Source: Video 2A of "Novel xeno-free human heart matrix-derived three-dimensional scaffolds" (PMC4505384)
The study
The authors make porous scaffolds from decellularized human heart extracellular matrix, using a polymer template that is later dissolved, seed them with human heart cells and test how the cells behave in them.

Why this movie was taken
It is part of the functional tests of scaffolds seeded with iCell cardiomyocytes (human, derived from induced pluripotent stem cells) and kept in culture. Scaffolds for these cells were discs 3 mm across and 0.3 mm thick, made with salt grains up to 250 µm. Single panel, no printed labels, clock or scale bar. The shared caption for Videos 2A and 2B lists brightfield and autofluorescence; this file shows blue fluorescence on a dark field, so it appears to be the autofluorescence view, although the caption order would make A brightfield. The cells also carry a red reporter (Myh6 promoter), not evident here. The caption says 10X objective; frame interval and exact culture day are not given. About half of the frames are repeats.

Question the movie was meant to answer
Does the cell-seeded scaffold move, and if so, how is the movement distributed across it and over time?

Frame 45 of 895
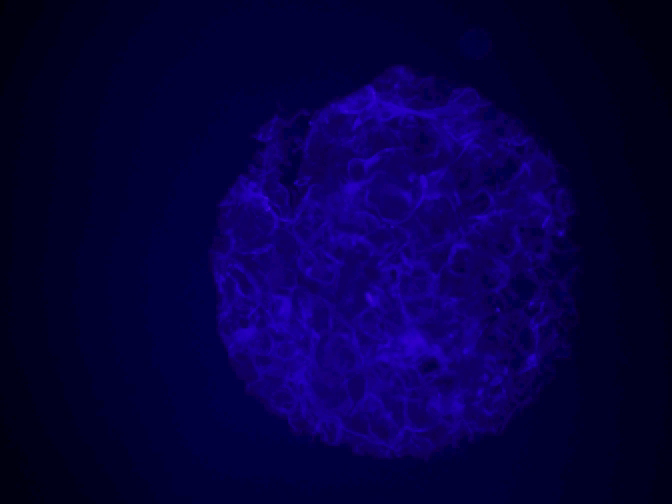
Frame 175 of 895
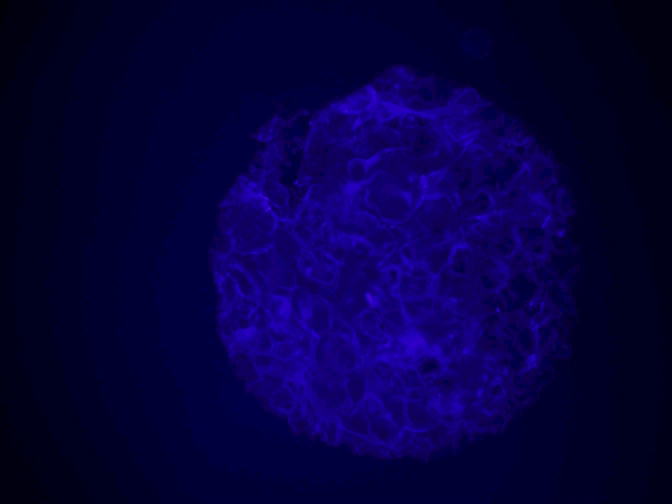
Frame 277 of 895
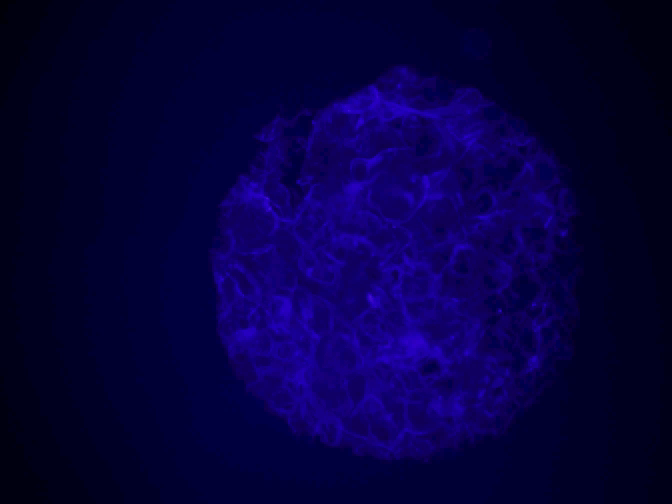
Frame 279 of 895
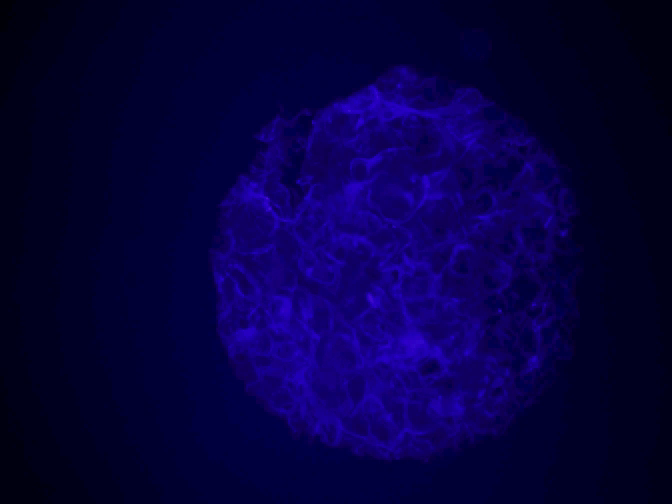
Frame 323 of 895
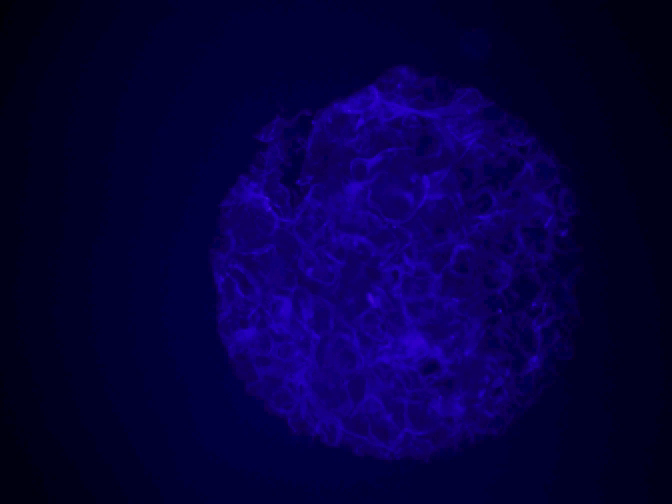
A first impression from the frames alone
Shortening seems concentrated in the half next to the edge that does not move. Per beat, the margin beside the flap moves almost nil, the central walls about two thirds of the full stroke, and the far and upper margins about 0.85 percent of the disc's width. Uniform shortening would put the centre at about one half. Differences between neighbouring points therefore give roughly twice the strain in the half beside the still edge (about 1.1 against 0.6 percent, inferred from rounded displacements). The far side, which moves most, would be carried partly as a passenger. This changes the earlier reading that the still edge may be poor in cells: the tissue just inside it may be the most active or the softest.

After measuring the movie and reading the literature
Beating heart patch shrinks unevenly, not half-by-half
In one beating heart-matrix disc filmed twice, the part that travels furthest shrank least in all 34 beats measured, while the strongest shrinking was in the opposite lower quarter and in a patch beside the nearly still edge.

First, what is missing. There is one disc, filmed twice, with no map of its cardiomyocytes, calcium or stiffness. I can say where the disc shrinks, not why.

Each beat draws most of the disc left toward a margin that hardly moves. The first reader saw the centre travel about two thirds of the stroke and inferred that the half beside that margin shortens twice as much. I registered relaxed and contracted frames of 19 beats and derived strain. The method returns a uniform map when the disc image is shrunk uniformly.

Across the middle and upper disc the reader was right: the centre passes half of the stroke in 19 of 19 beats. In the lower third it does so in 0 of 19. Over whole halves, left-right shortening is 1.5 times larger near, in 19 of 19 beats. Counted as lost area, the halves are close (-1.46% and -1.35%), and without the slit nearly equal, near larger in 11 of 19.

The pattern is patchy. Outside the slit, the upper-far quadrant shrinks least and the lower-far most, each in 19 of 19 beats, although the upper-far quadrant travels further than either lower one. A patch just inside the near-still edge also shortens strongly, more left-right than the lower-far quadrant in 19 of 19. That edge itself moves slightly inward, so its small motion is no sign of missing cells.

The brightfield movie of apparently the same disc repeats this in 15 beats: middle 15 of 15, lower rows 0 of 15, upper-far least 15 of 15, lower-far most 15 of 15, with map correlations of 0.83-0.90. Two things differ: near-half area loss is slightly larger there without the slit (12 of 15), and the edge patch exceeds lower-far area loss in only 3 of 15. Removing the slit region widely leaves the left-right asymmetry, so the slit is not its main cause. Curl out of plane is not excluded.

Seen: uneven, repeatable shrinking of one disc. Untested: whether weak regions are cell-poor or stiff, and strong ones active or soft. The reader's idea holds locally as strain, not as activity, and not for the half.

The paper says the scaffold contracts in unison and admits imperfect unity; none of its five figures plots movement, and the reporter image in Fig. 3g is another scaffold. Uneven strain in beating engineered heart tissue is known, nearest in PMC10965069. This is a new case of a known kind, and a warning that stroke is not local contraction.

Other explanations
1) The half beside the still edge is the most active or softest (first reader). For: exx larger near in 19/19 and 15/15; edge patch has the strongest exx against lower far in 19/19 and 14/15. Against: lower rows reverse (0/19 and 0/15); lower far is the strongest quadrant in 19/19 and 15/15; area loss without slit is near-equal (near larger 11/19, 12/15). Likelihood 0.1 for the half; a local version, that the edge patch is among the strongest, is shown as strain but not as activity or softness.

2) Out-of-plane tilt or curl. For: local contrast falls 2-3% at contraction. Against: alike in both halves (0.980/0.984); same map with other optics (r 0.83-0.90). Both recordings view the disc in projection, so curl is not excluded. Likelihood 0.1 as main cause.

3) Slit closure alone. For: lips close 0.9-1.9 px. Against: asymmetry in exx survives wide exclusion, 19/19 and 15/15. Likelihood 0.05.

4) Noise, drift, flicker. Against: uniform synthetic control stays uniform; background brightness against beat r=-0.09; background marks in Video 2B shift at most about 0.2 px. Likelihood 0.01.

5) Still edge because cell-poor. Against: the adjacent patch shortens 1.8% and the margin moves inward in every beat. Friction or attachment there is possible and untested. Likelihood 0.03.

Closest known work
Nearest: PMC10965069 (MicroBundleCompute; opened, passages). Same: full-field displacement and subdomain strain in brightfield movies of beating hiPSC tissue, with heterogeneous deformation. Differs: post-anchored bundles.

PMC11888419 (Heart Scar-In-A-Dish; opened, passages). Same: regional strain, with weak regions moved by active ones. Differs: deliberate injury; its wounds stretch, whereas here the weak quadrant still shrinks by 0.64%.

PMC6895104 (AR-DIC; opened, passages): displacement and strain maps of beating cardiomyocyte tissue with primary and secondary contracting regions.

PMC6004416 (fibrin microthreads; opened, passages): average and maximum contractile strain only in the passages read.

What is left as new: the map for this porous human heart-ECM disc and the mismatch of stroke and shrinkage in it. Five searches (15, 16, 24, 25, 28) returned no such map by title and opening; that is not proof of absence.

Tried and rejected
Against my first reading: the slit as a main driver was demoted, since exx asymmetry survives wide exclusion. Wide-patch slit closure of 1.2 px spanned 80 px and included tissue; replaced by lip tracking. Saying that lower far is simply the strongest place was too broad: the edge patch exceeds it in area in 14/19 beats here but 3/15 in brightfield. With wide exclusion, area strain is larger near in 10/19 beats here but 13/15 in brightfield, so equal halves is firm only for the main movie.

Other: strain against local autofluorescence r=0.06 and -0.10, no positive control, says nothing of cells. The red channel cannot serve as a reporter map: it follows blue (r=0.96), so it is likely bleed-through or colour coding. Near-edge trend over beats weak (rho 0.42, p=0.075); total mid-row shortening rose (rho 0.73), cause not pursued. First flow script gave no output and was rerun.

